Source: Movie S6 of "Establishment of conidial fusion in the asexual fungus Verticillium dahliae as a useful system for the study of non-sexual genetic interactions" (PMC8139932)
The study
The authors examine cell-to-cell fusion between conidia (asexual spores) and germlings (germinated conidia) of Verticillium dahliae, a plant-pathogenic fungus with no known sexual stage. Such cells can form thin bridges called conidial anastomosis tubes (CATs). The study sets up assays and live imaging for these and asks what happens to the cells' contents.

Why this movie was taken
It belongs to the time-lapse work on nuclei in self-pairings, where all cells are of the same strain. The strain is isolate Ls.17 expressing histone H1-mCherry, which labels nuclei (red); cell outlines are in the grey transmitted-light image. There is no drug treatment or gene knockout. For CAT assays, conidia are incubated in water, without added nutrients, at 24 °C. Single panel, widefield epifluorescence, 25 frames. The paper states images every 5 or 10 min for up to 24 h; the interval for this movie is not given. No clock or scale bar is visible in the frames supplied.

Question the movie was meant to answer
How do the nuclei of cells paired through a CAT behave over time, in number, position and appearance?

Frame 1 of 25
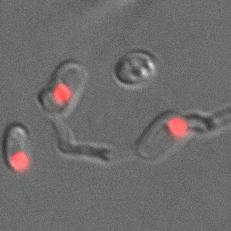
Two conidia of one strain appear to be pairing through a conidial anastomosis tube (CAT). *Verticillium* conidia usually carry a single nucleus, marked here by histone H1-mCherry bound to chromatin. In other fungi, such as *Neurospora*, CATs home toward a partner by chemical signalling; walls are then remodelled at the contact and plasma membranes merge, joining the cytoplasms. Without added nutrients, these cells probably draw on stored reserves, and fusion would let them pool resources. It would also put two nuclei in one shared compartment, and the movie asks whether both persist, move or change.

Each likely partner still holds one compact, rounded nucleus within its own cell body, and no H1 signal lies in the bridge. A narrow, bent tube leaves one pole of the upper conidium and runs toward the near end of its neighbour, where its outline becomes faint. Contact is therefore likely, but the image cannot show whether the cytoplasms are already continuous. The neighbour's nucleus sits at its opposite pole, beside a second tubular extension leaving the field, so this cell may have another connection or a germ tube. A separate uninucleate conidium lies nearby as a useful comparison. The rounded, granular cell shows no nuclear signal; it may be dead or not expressing the marker.

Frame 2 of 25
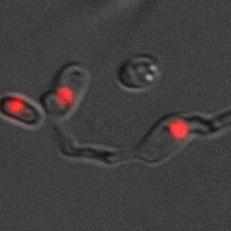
The paired cells are holding their nuclei in place while the bridge between them persists. Each partner still has one compact, rounded H1-mCherry nucleus in its own cell body, and none has entered the tube. The tube's walls can now be followed almost without a break into the near pole of the neighbour, which strengthens the case for attachment. Sharper focus could explain this as well as wall growth, and neither proves that the membranes have fused. If the cytoplasms are already joined, nuclear migration is not an immediate consequence; the nuclei are probably held by the cytoskeleton or lack a driving force.

The unattached conidium, if it is the same cell, has shifted and turned to lie beside a small bulge on the upper conidium. *Verticillium* conidia are non-motile, so it probably drifted. No bridge joins them. The whole image is darker, so nuclear brightness cannot be compared between these frames.

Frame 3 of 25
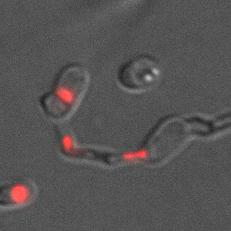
The neighbour's nucleus has most likely divided, with both daughters now in or entering the bridge, so three H1-mCherry bodies replace two. The neighbour's cell body has emptied; a stretched, slightly dumbbell-shaped nucleus lies at its junction with the tube, and a small one sits at the tube's bend with a faint tail back toward the neighbour. They cover roughly 40% and 55% of the area of the former neighbour nucleus and together carry about four-fifths of its signal. The upper conidium's own nucleus, now bar-shaped, keeps a similar share, so it has not halved. A nucleus arriving through the neighbour's second extension should have added a nucleus's worth of signal, which is not seen.

In *V. dahliae* self-pairings, fusion is often followed by division of one nucleus and passage of a daughter through the CAT (PMC8385987). A daughter at the bend would already have crossed the contact, so the cytoplasms are probably open. Microtubule motors or cytoplasmic flow could carry it; the movie does not show which. Squeezing through the narrow tube, late mitosis or both could explain the stretched shapes.

A separate conidium keeps a round nucleus, so the deformation is not general.

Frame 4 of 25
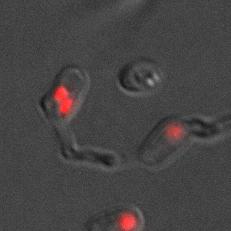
One daughter nucleus has most likely completed the crossing into the upper conidium, while its sister has returned to the neighbour. The upper cell now holds a two-lobed H1-mCherry mass with about 1.8 times the signal of its single nucleus in frame 2, as expected if the nucleus from the bend lies against the resident one. The neighbour's nucleus, stretched at the tube junction before, is round again toward the opposite pole but has less than half its former area. It is also out of focus, which exaggerates the loss. The two cells together carry nearly the same signal as in frame 2, so the chromatin has been redistributed rather than added from outside.

This fits division of the neighbour's nucleus with transfer of one daughter, and it means that the bridge was open to a nucleus. Division of the upper nucleus would not by itself explain the neighbour's loss. The count is therefore probably still three, now two and one. In other *V. dahliae* fusions this crossing takes 10–20 min and begins a two-nucleus phase in the recipient (PMC8385987).

The touching lobes do not establish nuclear fusion.

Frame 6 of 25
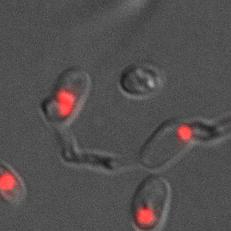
The upper conidium keeps two nuclei's worth of chromatin as its two H1-mCherry lobes draw into one broad, oblong mass. Separating daughters should move apart, so this is not late division in that cell. The mass has about 1.5 times the area and 1.6 times the signal of single nuclei in unconnected conidia. Two nuclei are therefore most likely pressed together or partly overlapping. A slight waist remains, but the strongest signal is saturated, so beginning fusion cannot be excluded.

The neighbour's nucleus has shifted to the mouth of its second extension and is compact and bright again. Part of its earlier dimness was focus, but it still has only about two-thirds of its pre-division area and less signal than the unconnected nuclei, as expected for one daughter. It may be drawn by the cytoskeleton or flow toward that tube, but has not entered it. The bridge persists without nuclei, so no further transfer is visible.

Two unconnected conidia, apparently drifting through, each keep one round nucleus. The one now beside the neighbour's near pole shows no tube.

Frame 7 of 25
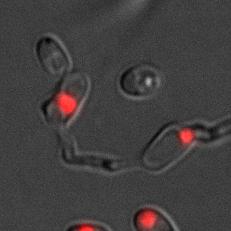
The two H1-mCherry lobes in the upper conidium have drawn into a single compact, nearly round body. The waist is gone, leaving only a slight shoulder on the side toward the bulge. Both nuclei's chromatin is still there: the body's area is about 1.4 times, and its signal about 1.6 times, that of a nucleus in a nearby unconnected conidium, and its signal has hardly changed since the lobes met. Loss of one nucleus is therefore unlikely, and no fragments or diffuse signal are visible. The remaining readings are two nuclei closely packed, with one partly over the other along the line of sight, or nuclear fusion, which requires two envelopes to merge. Outline alone cannot separate them.

The neighbour's nucleus stays at the mouth of its second extension, smaller than those of the unconnected conidia, suggesting it is held there rather than being swept along. The bridge remains without nuclei. A conidium lacking H1 signal has arrived against the upper conidium's free pole, probably by drifting; contact alone does not show fusion.

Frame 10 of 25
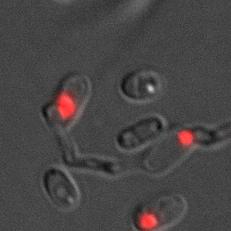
The upper conidium continues to hold about two nuclei's worth of chromatin in one H1-mCherry body. The body stays nearly round at first, then lengthens into a smooth oval without a waist. Its area and signal have not fallen and remain about 1.5 and 1.6 times those of an unconnected nucleus, so one nucleus has not been lost. Two nuclei packed together would fit, with the oval showing them slightly offset. A fused nucleus changing shape or turning remains possible. No fragments or diffuse H1 signal support breakdown.

The neighbour's nucleus remains compact at the mouth of its second extension, and the bridge contains none, so the pair has entered a quiet phase after its rapid rearrangement. Its position is probably maintained by the cytoskeleton or by the narrow opening.

The conidium without H1 signal has left the upper cell's pole, showing that their contact was not a lasting attachment. Two other unlabelled conidia now lie beside the neighbour and near the bridge's bend, with no visible tubes joining them.

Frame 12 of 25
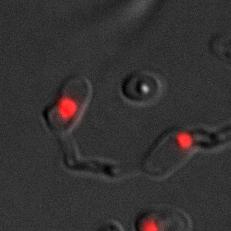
The upper conidium's H1-mCherry body remains single in outline through another change of shape. It narrows briefly into a wedge with its point toward the bridge, then rounds up again without entering the tube. A short pull from microtubules or cytoplasmic flow, or rotation of two packed nuclei, could produce the taper. The summed H1 signal does not drop, so neither nucleus appears to have been lost; close packing and nuclear fusion both remain possible. A faint haze around the body is more likely out-of-focus light than released histone, because the body stays compact and bright.

The neighbour's nucleus holds at the mouth of its second extension and the bridge stays empty, so the quiet phase in nuclear traffic continues. The two unlabelled conidia have left the pair, confirming that they were only resting nearby, while the bridged cells keep their positions, as expected if they are firmly joined or stuck to the surface.

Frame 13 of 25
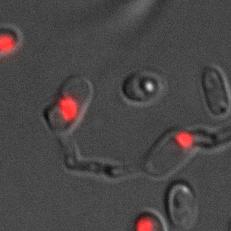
The paired cells stay in their quiet phase, with nuclear position and total signal unchanged. The upper conidium's H1-mCherry body lengthens slightly into an oval without a waist or second lobe. This is within the range of shapes it has already taken, so it adds no new evidence for division or separation. Its signal is still well above that of the neighbour's single nucleus, so it continues to fit two packed nuclei or a fused one rather than loss of one. The neighbour's nucleus remains at the mouth of its second extension.

The bridge carries no H1 signal, but its interior now looks more beaded along the stretch beyond the bend. These beads are probably vacuoles or other organelles in the tube's cytoplasm, and a small focus change could have made them clearer. They do not show transfer between the cells.

Other conidia, with and without H1 signal, have drifted into view, and none has a visible tube to the pair.

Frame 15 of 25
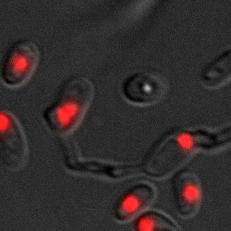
The upper conidium's nuclear material changes shape and shifts slightly toward the bulge and bridge, while nuclear traffic between the partners stays quiet. Its H1-mCherry body first keeps its smooth oval, then becomes broader and angular, with one corner toward the bulge and a shallow notch on the opposite side. Nuclei in the nearby unconnected conidia stay rounded, so focus alone is an unlikely cause. Two closely pressed nuclei shifting against each other would give such a notch, and the body's area, about 1.6 times that of those rounded nuclei, fits this. Microtubule pulling on a fused nucleus could also distort it this way. No separate bodies have appeared, so division is not shown.

The neighbour's nucleus stays compact at the mouth of its second extension, and the bridge carries no H1 signal. The beads in the bridge have become less distinct as the walls sharpened, so their earlier clarity was probably focus. Several uninucleate conidia have drifted close, but none shows a tube to the pair.

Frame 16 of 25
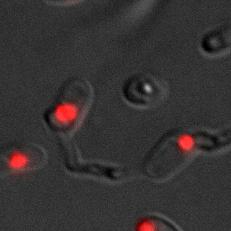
The upper conidium's nuclear material recovers a compact, nearly round form, so the angular distortion was brief and reversible. The H1-mCherry body has lost both its corner and its notch without splitting, and it stays on the bridge side of the cell, close to the bulge. Two closely pressed nuclei could do this by rotating back into line; a fused nucleus could relax this way once a cytoskeletal pull eased. The body remains larger than a single nucleus, so nothing has been lost. The recovery argues against the notch having been an early step of division.

The neighbour's nucleus remains compact at the mouth of its second extension and the bridge carries no H1 signal, so traffic between the partners stays quiet. The bridge looks fainter where it meets the neighbour, but probably because of focus, since both cells hold their positions. Most of the nearby loose conidia have been replaced or lost from view, as expected for unattached cells.

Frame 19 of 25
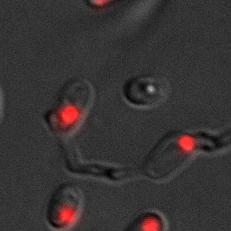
The upper conidium most likely still contains two separate nuclei, because its H1-mCherry body briefly resolved into two lobes with a clear waist, then closed into one rounded body again. Two nuclei pressed together and rolling around each other would look double side-on and single when stacked along the line of sight. The doubled chromatin carried by this cell since the crossing fits them. A fused nucleus pinched by cytoskeletal pulling remains possible, but a division that began and reversed is unlikely.

The body is now compact and slightly smaller, and a faint H1 haze fills the cytoplasm toward the bulge and tube. That could be light from a second nucleus out of focus, or histone released as one nucleus breaks down; whether it strengthens will help decide.

The neighbour's nucleus stays compact at its second extension's mouth, and the bridge carries no nucleus, so these changes occur within one partner without visible transfer.

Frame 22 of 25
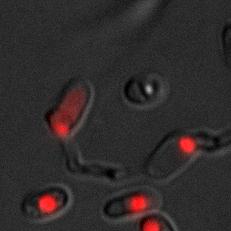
One of the two nuclei in the upper conidium has most likely broken down. The H1-mCherry haze beside the bright body strengthens step by step, then within one interval a diffuse pool fills most of the cell, leaving one smaller compact nucleus at the tube's mouth. The cell's total H1 signal hardly changes, so marker has been redistributed rather than lost or exported. The neighbour's nucleus stays compact throughout, which favours histone release over a change of focus. A compact nucleus survives beside a pool carrying more signal than it does, as expected if one of two nuclei was degraded. Partial breakdown of a fused nucleus is less likely.

Just before this, a sharp edge separated the nuclear mass from a clear, vacuole-like space in the far end; that edge is now gone and the pool occupies the space. Released marker has therefore probably entered a vacuole. In other *V. dahliae* self-fusions, degraded nuclei associate with Atg8-marked autophagic organelles (PMC8385987). A collapsed vacuole or cytoplasmic spread could look similar. The pool does not extend through the bridge, suggesting confinement in an organelle or a blocked tube. The cell outline remains intact, so there is no sign of lysis.

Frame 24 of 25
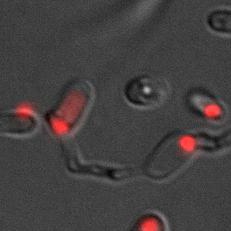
The released histone marker now looks confined to an organelle, probably a vacuole, while one nucleus survives beside it. In the upper conidium, the diffuse H1-mCherry pool has kept its even glow but drawn back from the far pole, and a darker strip partly separates it from the compact nucleus at the tube's mouth. Marker free in the cytoplasm should have spread around the nucleus and into the bridge, so these edges favour vacuolar uptake, as in nuclear autophagy, over the cytoplasmic spread or blocked tube I had left open. No membrane marker confirms this.

The remaining nucleus briefly looked broad and mottled, then became compact and bright again. Breakdown should not reverse, so it was probably deformed, out of focus or overlapped by the vacuole.

The neighbour's nucleus is unchanged and the bridge carries no H1 signal. The pair thus appears to have gone from three nuclei to two, one per cell, if the two lobes were separate nuclei.

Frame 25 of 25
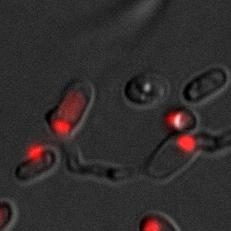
The pair ends the movie in a stable state, with one compact nucleus in each partner and the released histone still held in the upper conidium. Its H1-mCherry pool keeps the same elongated shape, leaves the far pole clear and is as bright as when it formed, as expected if the marker is trapped in a vacuole, where mCherry degrades slowly. The shallow dark strip between pool and nucleus persists, which supports a separate compartment, although no membrane marker proves it.

The surviving nucleus stays at the tube's mouth and the bridge carries no H1 signal. Overall, the sequence best fits division of the neighbour's nucleus, passage of one daughter through the open bridge, a long phase with two nuclei in the recipient, then degradation of one. In other *V. dahliae* self-fusions the recipient's original nucleus is the one degraded (PMC8385987); here the two carry the same marker, so the victim cannot be named.

Loose conidia have drifted against the neighbour and near the bridge without visible tubes; one nucleus seems to lie partly outside its cell, probably because that cell moved between exposures.

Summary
Two *Verticillium* conidia of one strain are paired through a CAT, which could let starved cells share resources and nuclei. The interval is not given; at the paper's 5 or 10 min, 25 frames would span about 2 or 4 h. In frames 1–2 each partner holds one compact H1-mCherry nucleus. By frame 3 the neighbour's nucleus has most likely divided: two smaller bodies, at the bridge's bend and at the neighbour's junction, together carry about four-fifths of its signal. By frame 4 the bridge is empty, the neighbour has one smaller nucleus, and the upper cell holds a two-lobed mass with about 1.8 times its former signal. The mass looks single from frame 7 and shows two lobes again at frame 17, but its signal never falls back to that of one nucleus. An H1 haze strengthens over frames 19–21 before a diffuse pool fills most of the cell at frame 22, beside one compact nucleus. The pool, probably vacuolar, and both nuclei persist to frame 25.

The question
The movie largely answers it. Number: nuclei go from two (frames 1–2) to three (frame 3), probably stay at three, two of them in the upper cell, until about frame 21, and end as one per partner (frames 22–25). Fusion of the upper pair is not excluded, but the returning lobes argue against it. Position: nuclei enter the bridge only around frame 3, and one daughter crosses to the upper cell by frame 4, so the bridge was open. Afterwards the neighbour's nucleus stays near its second extension, while the upper cell's survivor ends at the bridge mouth. Appearance: nuclei stretch and recover (frames 3–4), and one breaks down, its marker becoming diffuse (frames 19–25) without loss of total signal. This matches the commonest route for nuclear transfer in *V. dahliae* self-fusions: division, migration of a daughter, a two-nucleus phase of 10 min to 3 h, then degradation of the resident nucleus (PMC8385987). Which nucleus dies here is not shown.

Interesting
1. The diffuse H1 pool has defined edges, stays out of the bridge and fills a space that was bounded and vacuole-like one frame earlier (frames 20–25). This suggests vacuolar uptake of a degraded nucleus. Confidence is moderate. In this species degraded nuclei associate with Atg8 structures, and Δ*atg1* and Δ*atg8* mutants keep extra nuclei more often (PMC8385987). A vacuolar membrane marker with a nuclear-envelope marker would show whether a whole nucleus is swallowed or its contents leak first.

2. The neighbour's nucleus divides and gives away one daughter between frames 2 and 4. Confidence is high for its source, because the upper cell's gain nearly equals the neighbour's loss, and moderate for the exact route, which was not captured. Faster imaging with tubulin-GFP would show spindle and pulling; a photoconvertible histone in one partner would show whether newcomer or resident is destroyed.

3. The neighbour's nucleus stays compact at the mouth of its second extension, while the upper cell's survivor settles at the bridge mouth (frames 22–25). Cytoskeletal tethering may hold nuclei there, perhaps away from degradation; confidence is low, because the vacuole may simply push the survivor aside. Brief microtubule depolymerisation and scoring of nuclear position against fate in many pairs would test this.

